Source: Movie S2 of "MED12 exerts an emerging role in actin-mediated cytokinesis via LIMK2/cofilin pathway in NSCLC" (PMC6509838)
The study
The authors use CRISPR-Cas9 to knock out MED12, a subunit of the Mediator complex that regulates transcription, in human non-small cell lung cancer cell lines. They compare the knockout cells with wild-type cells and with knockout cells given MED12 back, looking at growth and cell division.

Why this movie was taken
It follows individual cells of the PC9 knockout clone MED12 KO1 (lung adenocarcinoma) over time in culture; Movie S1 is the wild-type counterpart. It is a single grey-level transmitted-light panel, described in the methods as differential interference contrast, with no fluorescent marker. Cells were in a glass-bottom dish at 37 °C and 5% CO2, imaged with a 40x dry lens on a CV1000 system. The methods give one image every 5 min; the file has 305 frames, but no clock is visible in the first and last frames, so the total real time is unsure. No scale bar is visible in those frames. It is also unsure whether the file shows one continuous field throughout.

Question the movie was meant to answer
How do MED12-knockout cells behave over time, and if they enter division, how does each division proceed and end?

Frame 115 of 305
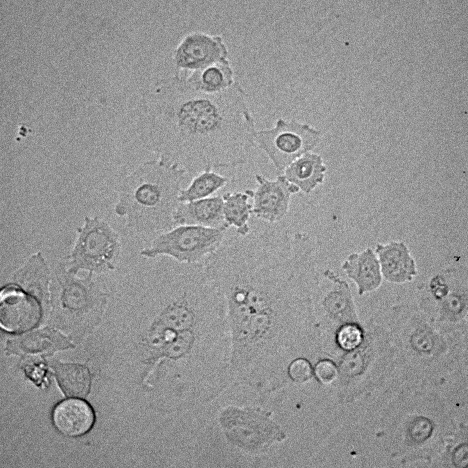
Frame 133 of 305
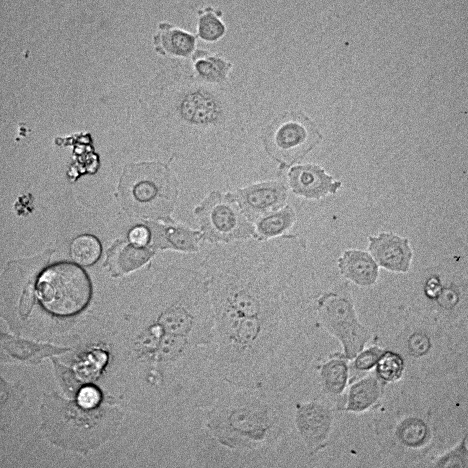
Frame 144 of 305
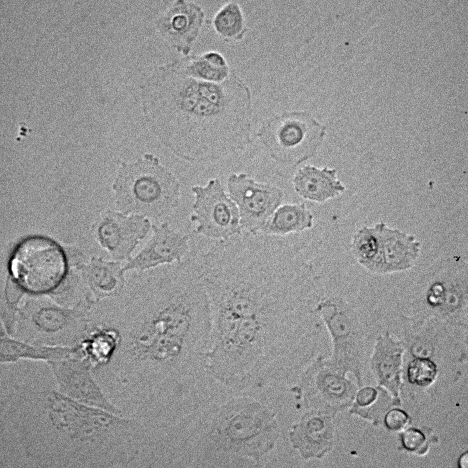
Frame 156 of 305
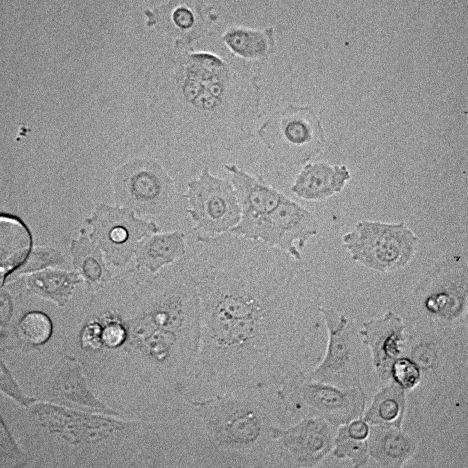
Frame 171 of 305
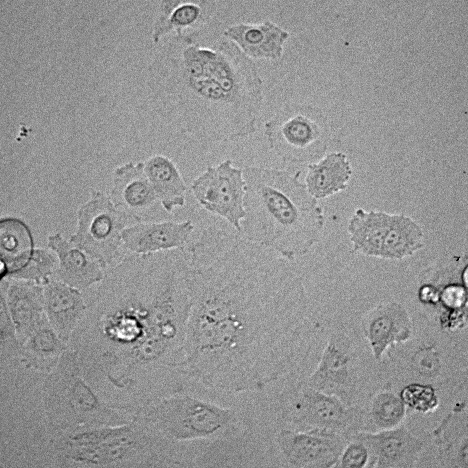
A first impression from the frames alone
Two sister cells each divide, and both of their daughter pairs then appear to merge. In the frames: the ruffled cell gives two daughters near frame 87. One is the oval-nucleated cell that cleaves at frame 230. The other stays just below it and seems to be the cell that cleaves at about frame 242. The first pair of products merges at frame 270 and the second appears to merge at about frame 301, 40 and 59 frames after furrowing. The notes report these as independent mergers. Inference: if the tracing holds, late separation failure is shared by sister cells, as an inherited state (extra centrosomes, bridge-prone chromosomes, low level of an abscission factor) would predict, and is not random per division. The second merger is less certain because a curved line remains between the nuclei.

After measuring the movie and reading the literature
Two sister cells both fail to finish dividing
In a lung cancer line lacking MED12, two sister cells each divided about a day after their own birth, and both pairs of daughters later rejoined into one two-nucleus cell; this is one sister pair of three that could be traced, in a field where 4 of 14 tracked divisions end this way, so it does not show that the tendency is inherited.

The test that decides the first reader's inference, an excess of sister agreement over chance in knockout, wild-type and rescued cells, could not be run: only three sister-division pairs were traceable, all in this knockout field. All 3 agree, but chance gives that 13-16% of the time, and one pair prompted the test. No marker for chromatin, centrosomes or midbodies exists in this movie, so cause is untested.

What is seen is solid. The isolated mother cleaves at frames 84-85. Her daughters A and B lie close at 92-95, then part, and are followed to their own divisions, A at 229-230 and B at 241-242. A's daughters share a thin strand early, keep separate borders to 268, then open into one outline; their nuclei stay pressed together to the end. B's daughters keep a sharp border to 299 and lose it at 300, leaving one outline with two nuclei for the last six frames. A brightness measure of the border supports B narrowly and does not settle A, whose values overlap a touching non-sister contact. The pictures carry the conclusion.

Rejoining is the paper's central phenotype. Fig. 4b shows it in a neighbour in this movie, with about 7 h of arrest. Matching figure to frames suggests 10-11 min per frame, so A and B waited about 7 and 10 h (inference). One knockout pair in Movie S4 also rejoins; the few wild-type divisions do not.

By eye, 4 of 14 tracked divisions merge late: A, B, Y and Z. Given one, its sister is expected to merge about one time in four; at least one of three pairs both merging is expected in 19% of shuffles, though 7-10% for a pair named in advance. Parent and daughter divisions agree in 4 of 7: the mother of A and B did not merge, and Z merged but its later division had not by the end; P and Q agree with their daughters. All four mergers are on the right side, so shared location is also open.

HeLa lineage work already reports rejoining clustered by lineage (PMC4802345), and A549 work finds it commoner between siblings (PMC9560164). What remains new is one doubly failing sister pair. A common knockout defect striking two sisters is the best reading; sister correlation is possible and unproven.

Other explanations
Of the sister match:
1. Inherited state shared by sisters (extra centrosomes, bridge-prone chromosomes, low abscission factor), about 20%. For: 3 of 3 pairs agree; published lineage clustering of fusion in HeLa (PMC4802345). Against: 3 of 7 parent-daughter comparisons disagree; chance 13-16%; no marker.
2. Shared place, density or time, about 15%. For: all four mergers (A, B, Y, Z) are in the right or upper-right area. Against: M and X in the same area did not merge. Not tested statistically.
3. Other or mixed, about 5%.
Of the observation (separate scale):
4. Fusion of fully separated sisters rather than an uncut bridge, about 10-15%. For: no link could be resolved just before either merger. Against: touching non-sisters A2/B1 keep their border; two-colour co-culture gave no double-coloured multinucleate cells, though that does not test sister fusion.
5. Overlap mistaken for merger: below 5% for A (about 35 frames as one cell), about 10% for B (6 frames).
6. Identity swap between A/B and neighbours: below 5%.

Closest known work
Nearest opened: PMC4802345 (HeLa lineage tracking, passages). Cell fusion was 5.0% of divisions, often between progeny of one progenitor, and in only 31.6% of lineages although 0.9 events per lineage were expected if stochastic. Same: rejoining is clustered by lineage, in a far larger sample. Differs: HeLa, several kinds of fusion, no comparison of two sisters' divisions in the passages read.
PMC9560164 (A549 lineage tracking with p53 silencing, opened in passages): fusion was more frequent between siblings, with persistent links after division cited. Same: siblings rejoin, in lung cancer cells. Differs: perturbation; no sister-division concordance in the passages read.
PMC6509838 (source, opened): the same phenomenon in the same movie, without sister analysis.
Not opened, abstracts only: PMC11090133 (late cytokinetic regression in human hepatocytes), PMC7594744 (sister embryonic stem cells joined by bridges have correlated exit timing).
Left as new: one traced MED12-knockout sister pair in which both divisions rejoined, and 3 of 3 agreeing pairs, not distinguishable from chance.

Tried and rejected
Splice or drift: rejected. Identity swap at 88-107: rejected frame by frame. Ridge measure: failed to establish merger A (values recover and overlap the non-sister control) and only narrowly supports B; no positive control run. First permutation code returned 0 for 3/3 agreement because of a boolean error; corrected in a check. Sister-excess test: not significant with three pairs. Strict parent-to-daughter inheritance: 4 of 7 comparisons agree, so neither shown nor excluded. Wild-type movies have too few divisions for a rate. Lineage tracing in S4 and a location-matched test were not done; no calls remain.

